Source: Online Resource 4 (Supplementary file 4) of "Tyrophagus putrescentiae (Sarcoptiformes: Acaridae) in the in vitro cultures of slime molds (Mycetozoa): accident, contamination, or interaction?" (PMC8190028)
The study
The authors grow slime molds (Fuligo septica, Physarum polycephalum and Didymium sp.) in dishes on moist filter paper with oat flour or flakes. The mite Tyrophagus putrescentiae appeared in old cultures, probably as a contaminant of the oats. They observe how the mites and the slime molds relate to each other.

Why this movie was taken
It is the control, showing mites in cultures without slime molds. The matching control figure describes Petri dishes with filter paper and oat flour. The movies were recorded in colour with a Nikon D7000 camera on an operating microscope; no stain or fluorescent marker is mentioned, so colours are taken to be natural. The movie opens with a title card, and sequences were edited, so cuts are possible. No clock or scale bar is visible in the two frames checked, and the real frame interval is not stated; mature mites are at most about 500–750 µm in body length.

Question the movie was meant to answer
What do the mites look like and do in a dish without slime mold, as a comparison for the slime mold cultures?

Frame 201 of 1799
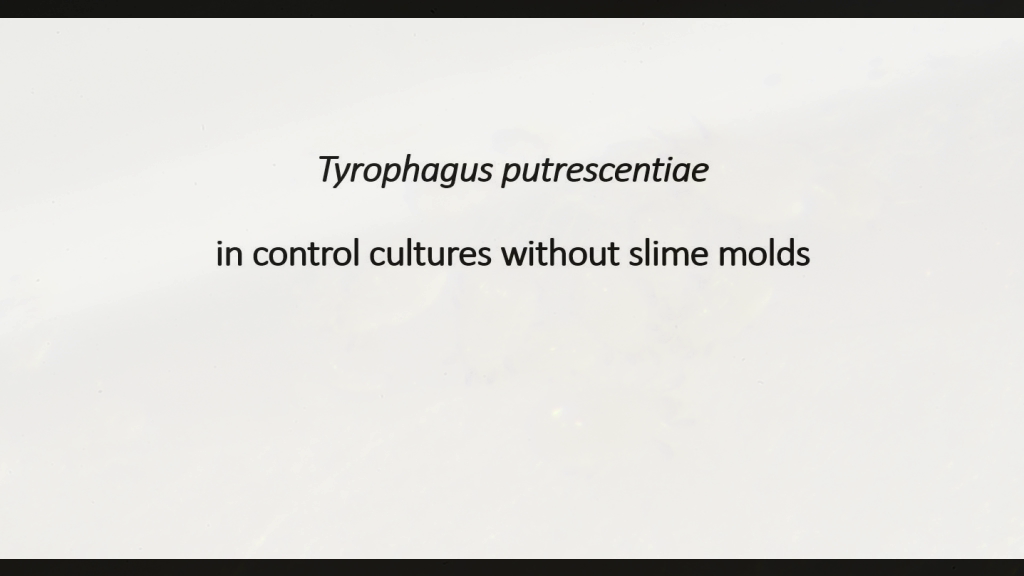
The system is a population of the mould mite Tyrophagus putrescentiae living on moist filter paper with oat flour. Each mite is a soft-bodied arachnid less than a millimetre long, with a thin cuticle carrying long sensory setae. Adults walk on eight legs, larvae on six, and they bite food with pincer-like chelicerae. From other work, this species eats protein- and fat-rich stored products and also grazes on fungi, so the flour and any microbes growing on it could both feed it. It has no tracheae and exchanges gases and loses water through the cuticle, which makes the damp paper as important as the food. Eggs pass through larval and nymphal stages to adults, so a thriving culture usually holds mixed ages.

This dish has no slime mold. It asks what the mites do when oats and moisture are all they are given; behaviour that also appears here cannot be credited to a plasmodium or its fruiting bodies in the other cultures.

The state of the mites cannot be read yet: the title card names the species and the control condition, and only a very faint trace of the coming scene shows through, too weak to identify animals, flour or activity.

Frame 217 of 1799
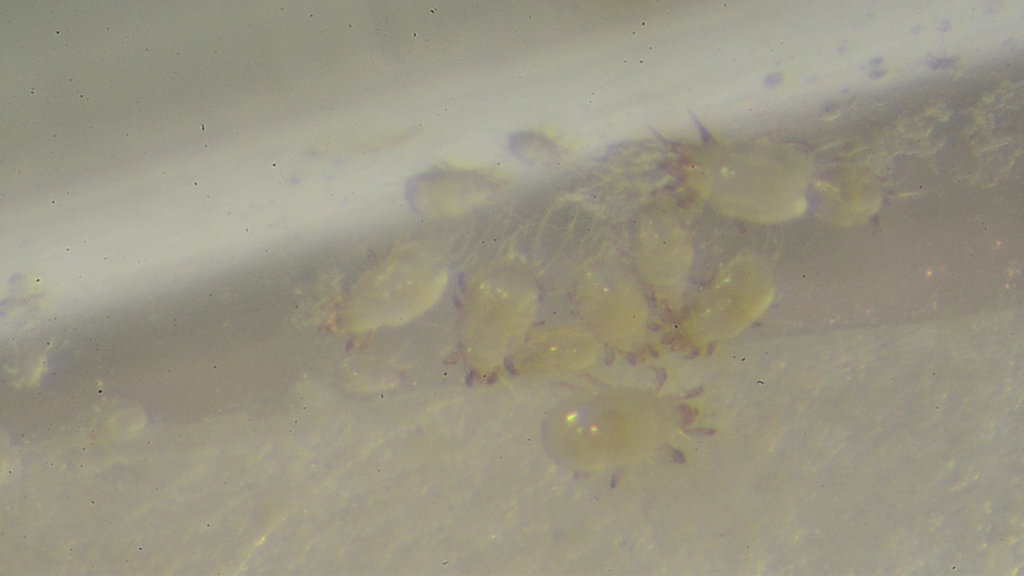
Without any slime mold, the mites gather in a loose group of about a dozen, most of them in the shaded angle where the paper seems to meet the dish wall, beside crumbly material that is probably oat flour. Between two of the mites at the paper's edge lies a streaked, straw-coloured piece without visible legs, probably oat husk or flake, so part of the group may sit on food. Moist air and contact with surfaces could also hold them there. Aggregation pheromones are known in some related mites, but nothing here tests that.

Their thin, pale cuticle leaves the rounded bodies translucent, while the legs and mouthparts are darker, as expected where cuticle is hardened for walking and biting. Body sizes differ, which fits mixed ages or sexes. The plumpest mite, on the paper, may be a well-fed adult or a female carrying eggs. One large mite has a smaller one against its rear; acarid pairs mate rear to rear, but simple contact is equally possible. Fine curved threads among the bodies could be setae or fungal hyphae.

The mites hardly move over this short interval, so feeding cannot be confirmed.

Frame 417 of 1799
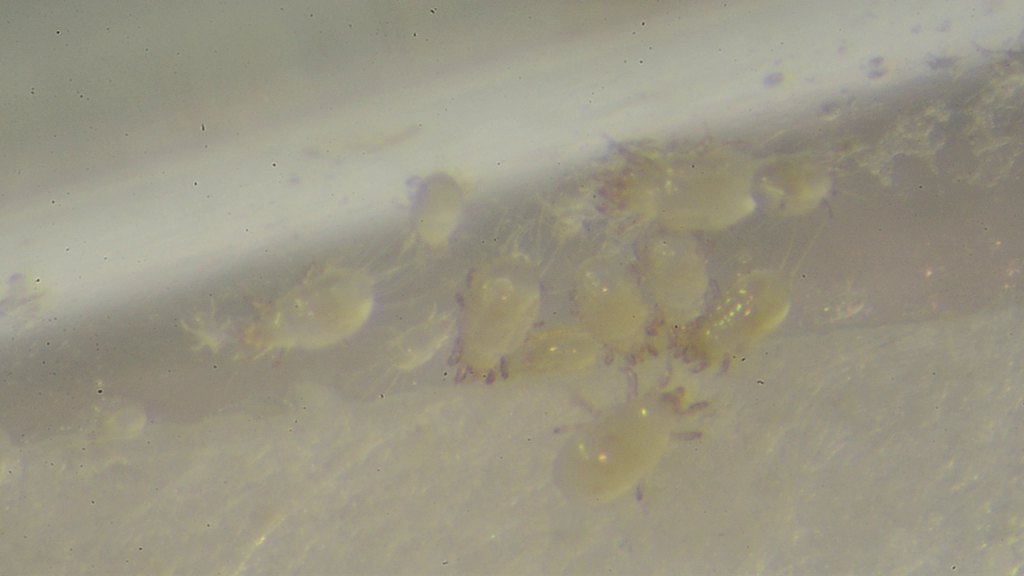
The group now splits into settled mites and moving ones. Three mites in the core stay planted, mouthparts down along the paper's edge, two of them flanking the straw-coloured piece, which does not move at all. That suits feeding on the piece or on microbial film there, or simply resting in shelter, since no chewing can be resolved.

The large mite and the smaller one at its rear shift together along the angle by about the same distance, still rear to rear and facing opposite ways. This strengthens the mating reading: in acarids the male typically clings behind the female and is towed as she walks. Genital contact is not visible.

The plump mite on the paper first swings away, then turns back with its forelegs toward the group, probably sampling odour and touch with the sensory hairs on its legs. The mite at the group's outer edge walks outward as a much smaller, pale mite, probably a juvenile, comes along the wall; the two end with the larger one's forelegs at the small one's body, probably testing it by touch and taste, without visible aggression. The mite on the wall pivots in place. Threads trailing from walking mites travel with them, so at least some are setae rather than hyphae. All this happens without slime mold.

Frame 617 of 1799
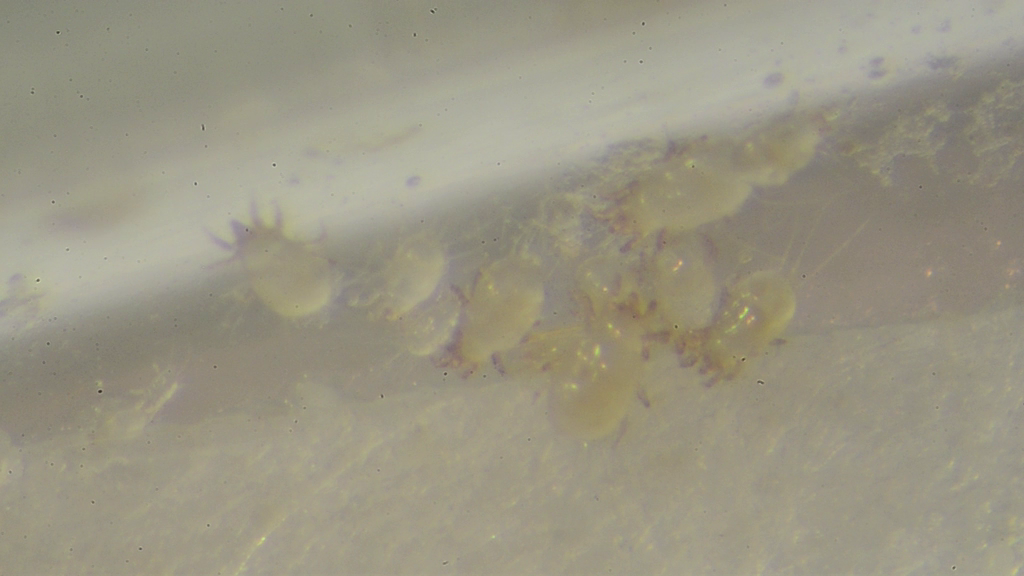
The plump mite on the paper turns its head in, walks into the core and climbs part-way over the middle planted mite, which stays put beneath it. By the end its mouthparts and forelegs lie over that mite's body while its rear is still on the paper. Being tolerated on a neighbour's back shows how closely these mites will crowd. It also means this mite is not itself feeding at the paper's edge; it may be pushing past toward food or shelter, or testing its neighbour, and attraction to other mites could do the same.

Elsewhere, traffic continues. The outer mite turns toward the wall and plants its spread forelegs on it, while the mite on the wall comes down into the angle. Another mite, blurred because it is out of the focal plane, walks steadily past along the wall without stopping, so the group does not hold every passer-by.

The coupled pair shifts a little yet stays rear to rear. Such persistence further favours mating over chance contact; in many acarids, copulation is prolonged.

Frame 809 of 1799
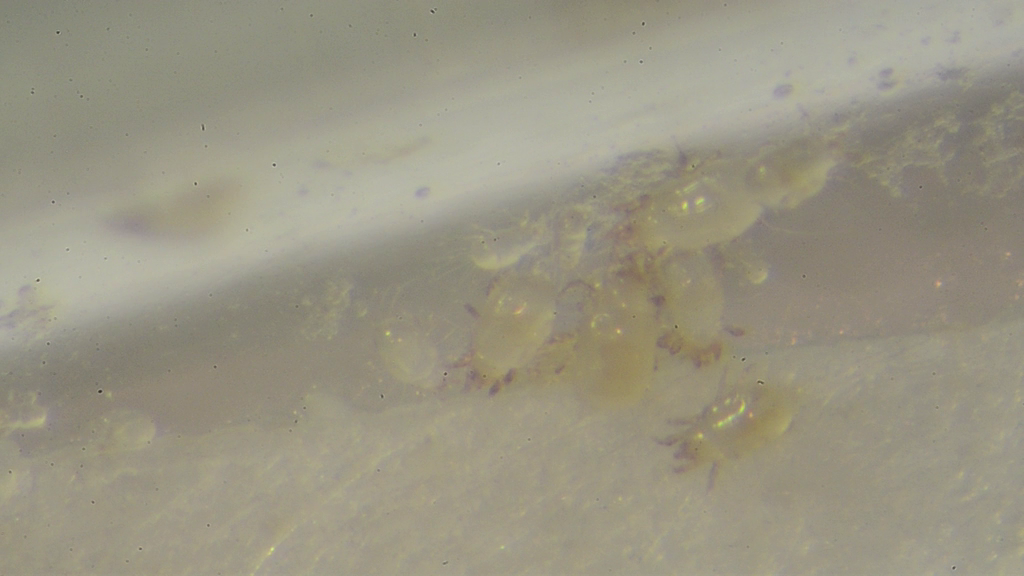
The mites keep trading places while a few hold the core. The plump mite advances farther across the middle planted mite, which disappears from view beneath it, until its head meets the front end of the large coupled mite in the angle below the crumbly material. It then stays there, while the mite beside it remains planted at the paper's edge. The plump mite's stay could reflect food in the angle, shelter or contact with the large mite's mouthparts; biting remains unresolved.

The mite with long trailing setae does the opposite: it pivots in place, then walks out onto the paper, forelegs spread. Perhaps it has fed enough, been jostled or resumed searching. The outer mite completes its climb onto the wall, blurring as it leaves the focal plane, walks along it, then turns and heads back. Such a reversal suggests local searching rather than directed departure, but its cue is unknown.

Two small, pale mites separate, one moving down to the paper's edge and the other up toward the crumbly material. Their size and faint legs suggest juveniles with less hardened cuticle. The rear-to-rear pair stays put, consistent with prolonged mating.

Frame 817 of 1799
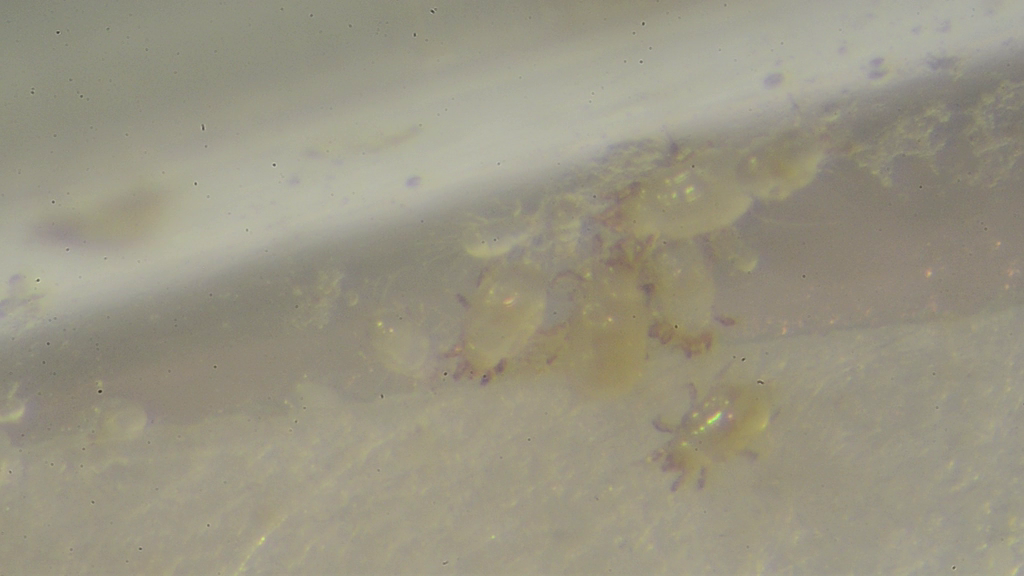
The mites again divide into walkers and residents. The blurred mite on the wall walks steadily, darker mouthpart end first, covering about half a body length away from the group, so its earlier reversal has not brought it back to the core. Such sustained, directed stepping probably reflects searching or travel along a surface, but no cue is identifiable.

On the paper, the mite that left the core swings its front end farther outward and takes a short step, its legs spread for support. This looks like the continuation of its departure, probably with the forelegs sampling the new surface.

The plump mite, its planted neighbours and the rear-to-rear pair keep their places relative to the paper and wall; their small common displacement is the whole view shifting. Their continued stillness still fits feeding or resting in the core and prolonged mating in the pair, but this interval is too short to decide between these readings.

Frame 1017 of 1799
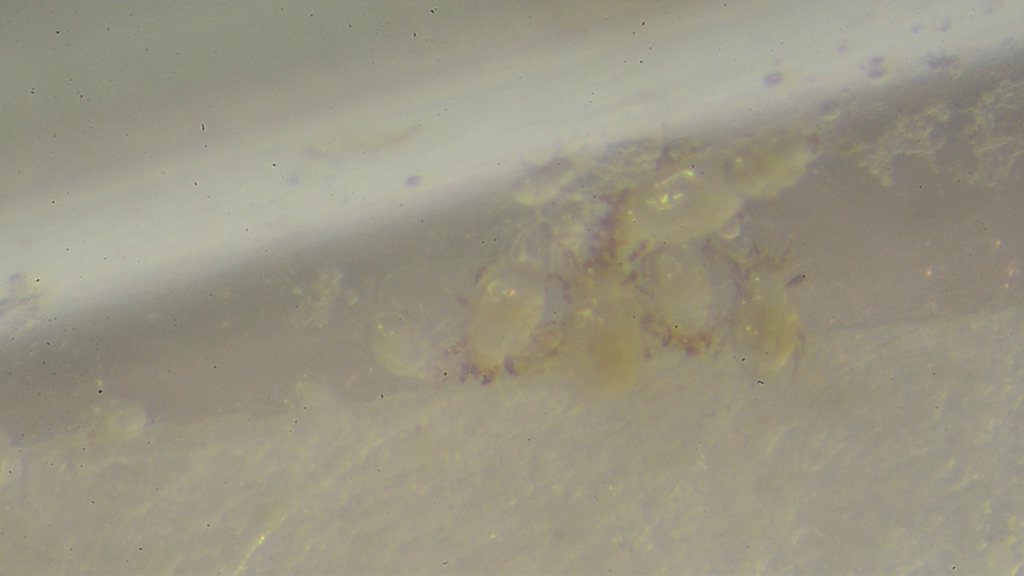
The mite that walked onto the paper returns to the group, so its outward step was a short local excursion, not the departure I suggested. It turns through roughly a right angle, walks back and meets the planted mite at the paper's edge head to head, forelegs among forelegs. It then swings aside and moves along that neighbour's flank into the angle, its front end now toward the wall. In acarids, chemical- and touch-sensing setae on the legs and palps guide such encounters, so it is probably testing its neighbour by contact while following food odour, moisture or mite odour.

The planted mite holds its place, mouthparts still down, showing no visible aggression or retreat. The plump mite also remains head-in, and the pair stays rear to rear, further supporting prolonged mating. A small pale mite shifts toward the crumbly material, while the wall walker leaves view. Return and tolerance of crowding therefore occur without slime mold.

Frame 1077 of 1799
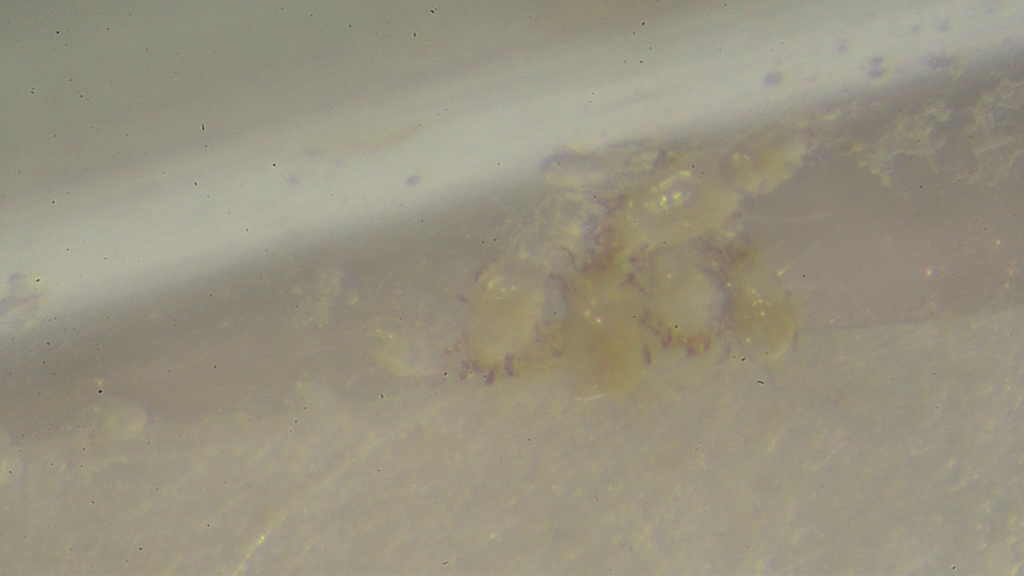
The mite that returned from the paper now settles into the group. It draws in the outer foreleg that was spread over open ground, then swings its front end toward its neighbours until its head lies in the narrow space between the planted mite's rear flank and the coupled pair. Most of this turn comes after the leg is withdrawn, while its rear stays almost in place, so the mite is pivoting rather than travelling. It has probably shifted from sampling the surroundings to following contact or odour cues from mates, or food among them. Its head points at bodies rather than the paper's edge, so feeding is not the only explanation.

The planted mite again tolerates this contact, and the plump mite remains head-in. The rear-to-rear pair holds, adding duration to the mating reading. A small pale mite near the crumbly material makes a short shift along the wall, perhaps foraging. The cluster has become tighter, still without slime mold.

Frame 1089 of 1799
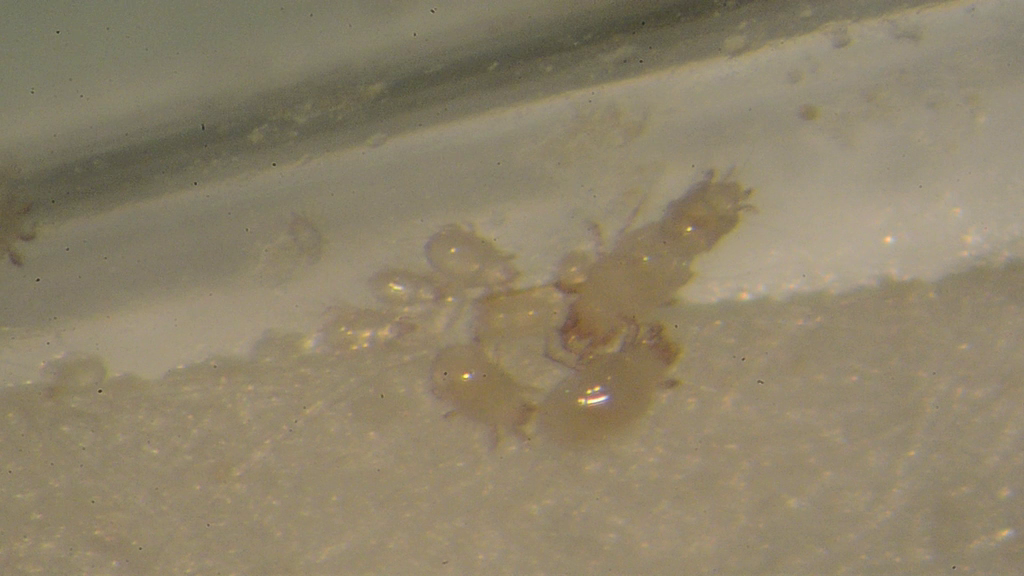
The mites again form a crowded group where the paper meets the wall, but this is a new sequence that fades in over the old one, so the changed positions are not movements. An angular straw-coloured piece at the paper's edge and two bumps in the paper lie in nearly the same arrangement as before, so this is probably the same spot at another time. The gap is unknown, so the duration of the earlier mating cannot be carried across. The piece has a square-cut end and no legs or setae, which fits oat husk or flake and could be part of what draws mites back.

A large mite, head toward the core, has a smaller one joined at its rear and facing away. Whether or not it is the same pair, the repeated posture makes chance contact less likely; genital contact is still hidden. Near the large mite's dark mouthparts and legs, the plump mite on the paper also has its front end at the paper's edge, consistent with shared food or mutual contact. Another mite points its head at the plump one's rear, perhaps sensing it as a possible mate or merely crowding.

Smaller mites, probably juveniles, sit at the group's flank, while another occupies the wall. Mixed sizes gathering at this edge again occur without slime mold.

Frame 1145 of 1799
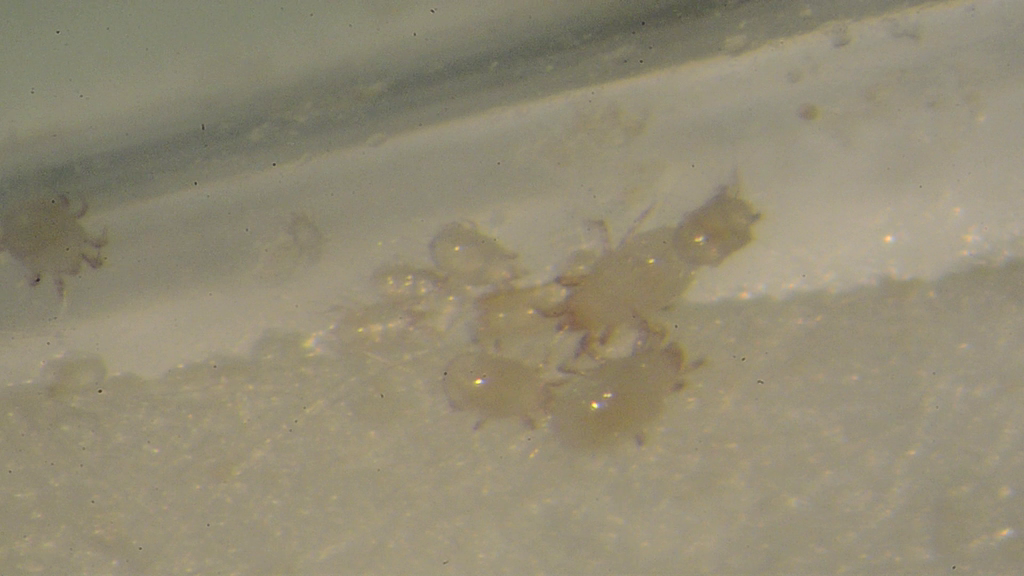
The mites in the core adjust to one another without dispersing. The mite behind the plump one swings level and steps forward early in the interval, bringing its head and forelegs against the plump mite's rear flank, where it stays. This favours deliberate contact over chance crowding, perhaps chemical sampling of a possible mate, but no mounting follows.

The large mite of the coupled pair turns its dark front end away from the plump mite and sets its mouthparts and a foreleg at the end of the straw-coloured piece, which stays motionless. If the piece is oat, she may be sampling or feeding while mated; females of the related acarid Sancassania berlesei can eat during copulation (PMC7069193). Chewing is not resolved. The plump mite shifts slightly and braces its outer legs, but its head stays at the paper's edge, still compatible with feeding. As the large mite turns, its smaller partner pivots with it and stays joined at the rear, which suits a mating attachment better than loose contact.

Meanwhile another mite walks in steadily along the wall, legs first, toward the group; whether it is attracted or just following the surface is unclear.

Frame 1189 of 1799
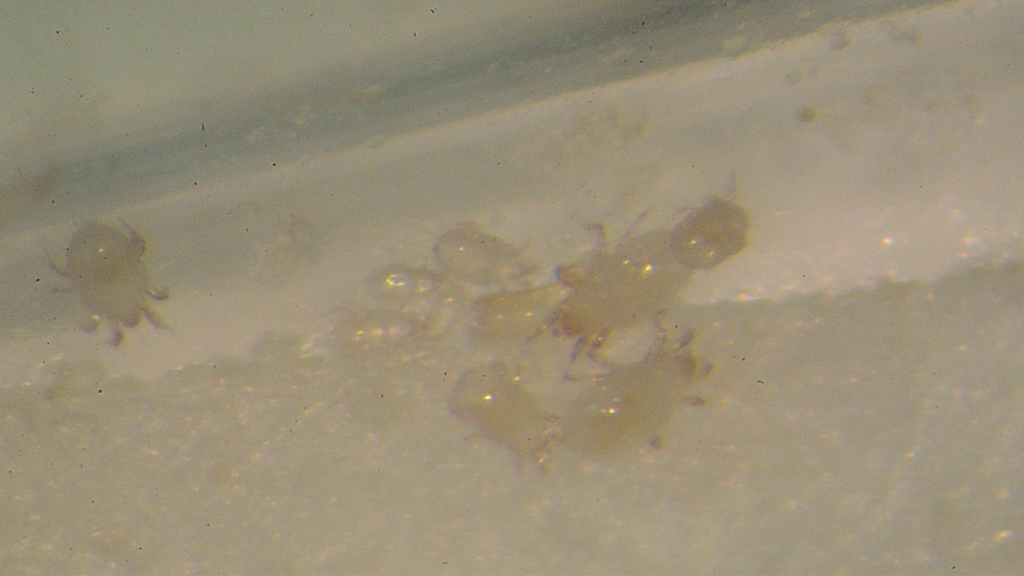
The mite on the wall now walks down toward the paper rather than straight at the group. Over about one body length its front end swings from facing the cluster to facing the paper's edge, its legs stepping steadily without a long pause. This weakens the idea that it is simply heading for its mates; moisture or food odour from the paper could be steering it, with the forelegs probably sampling ahead.

The mite behind the plump one swings its head outward onto the paper early on, then holds there with its front still beside the plump mite's rear. No mounting follows, so brief contact testing or a search for food now fits better than courtship. The plump mite moves little, though its distance from the large mite widens slightly.

The large mite keeps its mouthparts at the straw-coloured piece, which fits feeding there if the piece is oat, while its rear partner tilts but stays joined, consistent with mating. A blurred body appearing farther back along the wall may be another arriving mite.

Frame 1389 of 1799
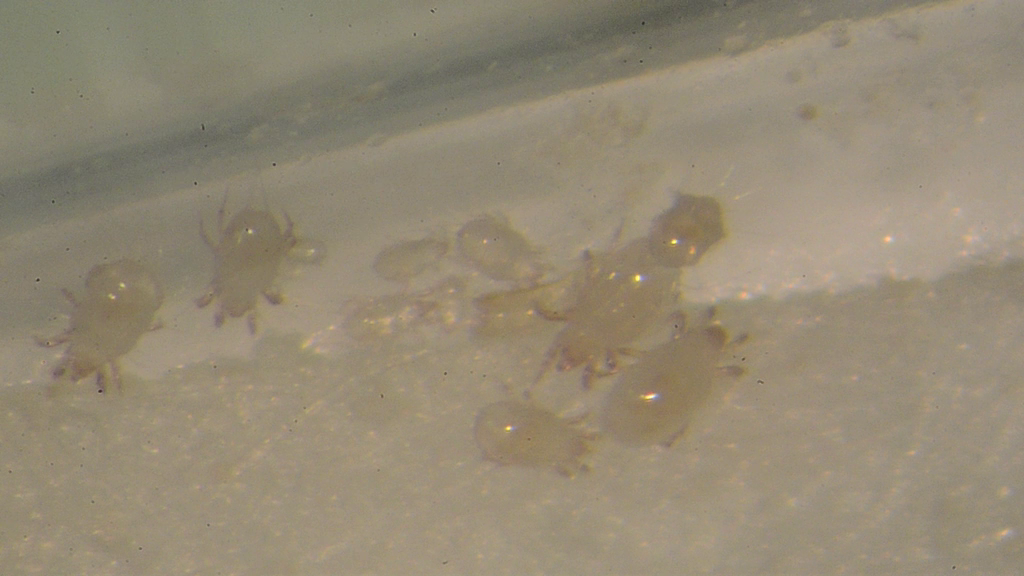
Two mites on the wall now end up with their heads toward the paper instead of joining the group, although their routes differ. The first drifts toward the group, then turns away and walks to the paper's edge, where its forelegs touch down. The second, probably the blurred arrival noted earlier, travels along the wall above the cluster, pauses, then turns sharply and walks down. These turns fit local searching, with moisture or food odour possibly guiding both, though gravity and the surface's shape could also contribute. On its way, the second mite walks onto a faint small object that had lain still on the wall. The object shifts as the mite passes and ends beside its flank; it is about half the mite's length, with fine projections, so a juvenile or cast skin fits better than an egg.

In the core, the large mite swings its mouthparts from the straw-coloured piece toward the paper, and its rear partner stays joined, strengthening the mating reading. The plump mite pivots, its head still at the paper's edge. The mite behind swings back to face the plump mite's rear, reviving the possibility of mate sampling, but it does not mount.

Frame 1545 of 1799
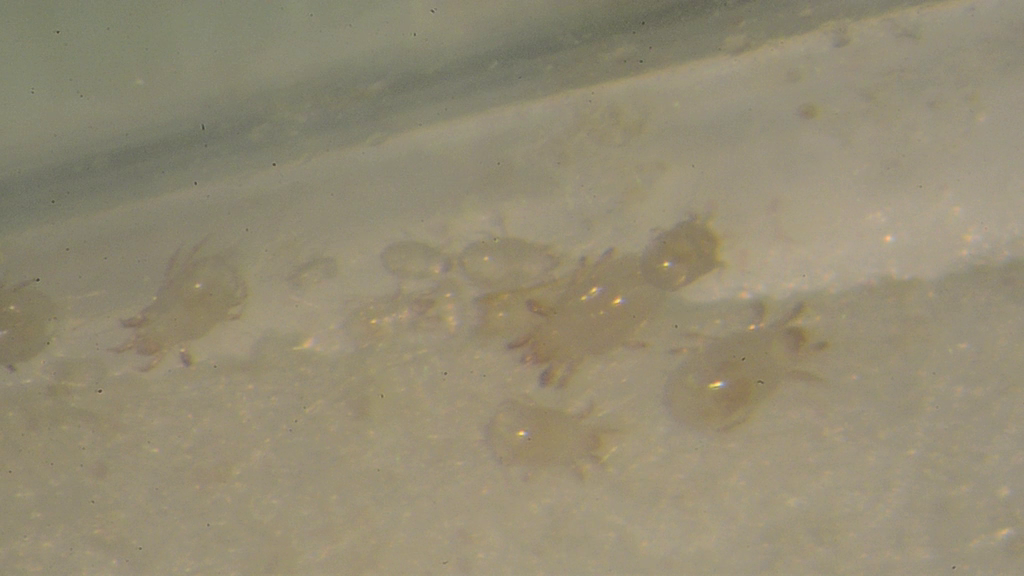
The plump mite now leaves the core, so whatever held it at the paper's edge was temporary. It walks forward in short bouts, turns briefly toward the wall, then swings outward with its forelegs reaching ahead, probably sampling the paper. Moving on suits a short feeding stop followed by search, or disturbance by neighbours. The mite behind it stays put as the gap opens instead of following, which weakens the mate-sampling reading.

The large mite swings its mouthparts back from the open paper to beside the straw-coloured piece, returning to the same probable food. Its smaller partner keeps its rear attached through this turn, further supporting mating.

Beside the wall, the first mite walks out of view along the paper's edge. The second turns the same way and approaches the edge, leaving the faint small object behind. That object was therefore not attached to it. It slides a little while the mite's hind legs are still beside it, then lies still once they move away, which fits a light cast skin being nudged at least as well as a juvenile walking.

